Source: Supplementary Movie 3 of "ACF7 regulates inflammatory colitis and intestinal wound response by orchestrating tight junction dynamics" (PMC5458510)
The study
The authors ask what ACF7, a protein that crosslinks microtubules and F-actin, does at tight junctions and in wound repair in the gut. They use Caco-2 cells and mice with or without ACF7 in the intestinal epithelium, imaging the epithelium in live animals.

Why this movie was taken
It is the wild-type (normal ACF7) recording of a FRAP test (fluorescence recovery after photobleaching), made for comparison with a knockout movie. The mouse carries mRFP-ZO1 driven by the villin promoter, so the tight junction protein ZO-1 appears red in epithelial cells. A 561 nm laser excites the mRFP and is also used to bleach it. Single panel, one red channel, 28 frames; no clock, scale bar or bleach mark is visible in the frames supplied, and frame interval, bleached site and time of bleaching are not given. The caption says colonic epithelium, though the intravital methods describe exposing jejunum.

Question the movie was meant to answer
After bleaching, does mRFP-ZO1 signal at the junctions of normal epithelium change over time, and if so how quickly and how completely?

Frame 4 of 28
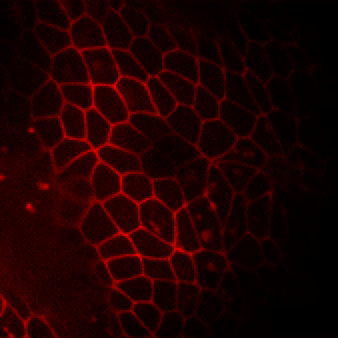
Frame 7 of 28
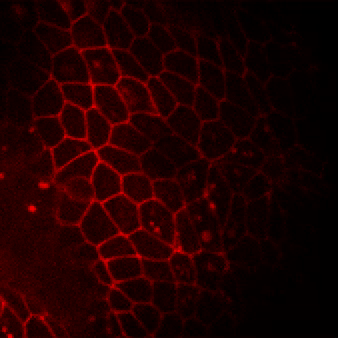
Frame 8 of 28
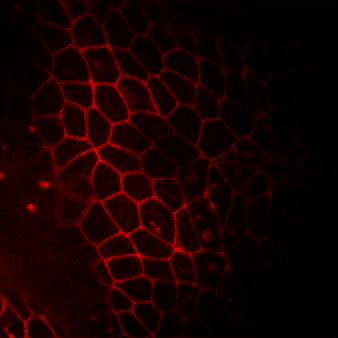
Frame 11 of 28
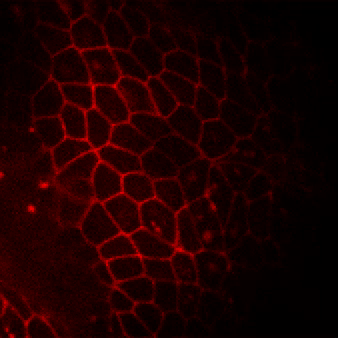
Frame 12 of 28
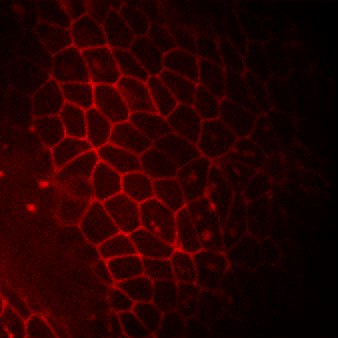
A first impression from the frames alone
The border with two depleted owners lags behind borders with one better supplied owner. Seen: the shared central border is among the faintest to recover and reaches only about half its pre-bleach relative level by my earlier estimate, while several outer borders are stronger. Established: each junction carries ZO-1 contributed by both cells. Inference: each cell may fill only its own half of the junction, so supply of labelled ZO-1, not only tight binding, could limit recovery. A pooled mobile fraction would then depend on how many owners were bleached. The central border also probably received the strongest bleach, which could give the same ranking.

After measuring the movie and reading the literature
Border between two bleached cells stays dimmest
After a laser darkened a patch of living mouse gut lining, the one border shared by the two darkest cells stayed dimmer than the eight borders around it in 24 of 25 later frames, but this single case cannot show whether the cause was that both cells had run short of glowing protein.

The test that would decide the cause, equal dose on borders with none, one or two depleted owners, cannot be run: the first bleached frame is clipped to black. The nearest substitute gave a split answer. What follows rests on one central border in one movie.

Two neighbouring gut cells sat at the centre of the bleach. The border they share was dimmer, relative to its own start, than all eight borders between a central cell and a neighbour in 24 of 25 later frames. It reached 0.20 over frames 4-11 and 0.48 in the final sharp frame, while the eight reached 0.29-0.48 and 0.53-0.88. Four ways of measuring it agree, and the eye sees it. That part of the first reader's observation stands. It weakens when each border is credited only with what the bleach removed: the central border is then lowest in 11 of 25 frames, most often beaten by 107|83.

Is shortage of label in both cells the cause? Their interiors did stay dark, near 0.55 early and 0.77 at the end, while first-ring cells returned to about 0.9 or more. ZO-1 is described as exchanging with a cytoplasmic pool (PMC3747223). And both one-owner borders that were equally black recovered better, 2 of 2. These fit.

But one stretch speaks against it. The inner end of 101|92 was also blacked out, though its owners are first-ring cells with more label. If each cell fills its own half, it should read 0.45 early and 0.76 mid-movie; it reads 0.24 and 0.30. The additive model also overpredicts 101|110 inner and misses 92|83 in two of three windows. Across borders, recovery follows the owners' remaining label only weakly (rho 0.52, p=0.08; 0.38, p=0.25 without the central border). A stronger dose at the centre remains possible, although recovery is flat along the central border.

The knockout movie cannot serve as a repeat, because most strongly bleached borders there hardly recover. The paper's FRAP panels (Figs 1f-g, 2g, 4e-f) do not separate borders by owner, and the supplementary PDF has no FRAP.

Seen: one dim, slow central border and two depleted cells. Untested: cause and mechanism. I put a material role for depletion at about 45%, and the half-and-half rule at 15%. Shortage of label is an ordinary risk when a bleach covers whole cell tops, so interest is low; the use is as a caution when reading pooled recovery values.

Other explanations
1. Stronger true dose at the centre, hidden by the black floor (about 30%). For: the central border crosses the hole centre and the core reads zero. Against: its end 21 px out recovers no better than its middle, and 116|101, equally black, recovers well. Unknown scan shape and dose leave this open.

2. Border-to-border differences in exchange rate, height or focus (about 20%). For: 101|92 inner is slow although its owners kept more label; corrected one-owner recoveries span 0.35-0.85 at frame 28; 107|83 often scores below the central border. Against: uncorrected, the central border is lowest in 13 of 14 frames from 4 to 17, before the worst focus loss.

3. Sideways spread along junctions, leaving the centre last (under 5% as main cause). Against: 101|92 inner continues into a less bleached stretch of the same border, yet recovers slowly.

4. Measurement or compression artefact alone (under 5%). Against: the border is visibly dimmest in averages of frames 4-6, 8-11, 12-17 and in 28, and stable across four ridge definitions. Compression does make frame 3, and so the corrected values, uncertain.

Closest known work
Nearest opened: PMC3747223 (passages). ZO-1-GFP FRAP in mouse epidermis and keratinocytes; mean mobile fraction 11% in epidermis, much larger in cultured cells; junction-specific recovery separated from cytoplasmic diffusion for E-cadherin; states that earlier work found turnover mainly by exchange with a cytoplasmic pool. Same: ZO-1, mouse tissue, pool exchange. Differs: no comparison by bleached owners in the passages read. Left as new: only the within-field comparison, for one border, of two depleted owners against one.

PMC12346661 (passages): ZO-1 FRAP on MDCK junctions, mobile fraction 62% in wild type; no owner comparison in the passages read.

Not opened: PMC3182251, PMC3415426, PMC5910415 (FRAP methods: mobility estimates, imaging bleaching, sample geometry and bleach inhomogeneity); PMC4709331 (intravital E-cadherin-GFP FRAP).

From memory, untested: Shen et al. 2008 and Yu et al. 2010 on ZO-1 exchange with an intracellular pool; two PMC ids I guessed were not in the open collection.

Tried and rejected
Radial dose within the black core: recovery did not follow distance from the hole centre. Frame 3 residual as predictor: rho 0.08 early, -0.06 at frame 28. Additive two-owner model: failed on 101|92 inner and 101|110 inner, and on 92|83 in two of three windows. Sideways spread as main cause: opposed by 101|92 inner. Bleach-corrected ranking: central lowest in only 11 of 25 frames. Knockout movie as replicate: too little recovery, unclear bleach mask. Not tried: sub-pixel shift of the border toward the better-supplied cell, since the two plaques lie far closer than one pixel.

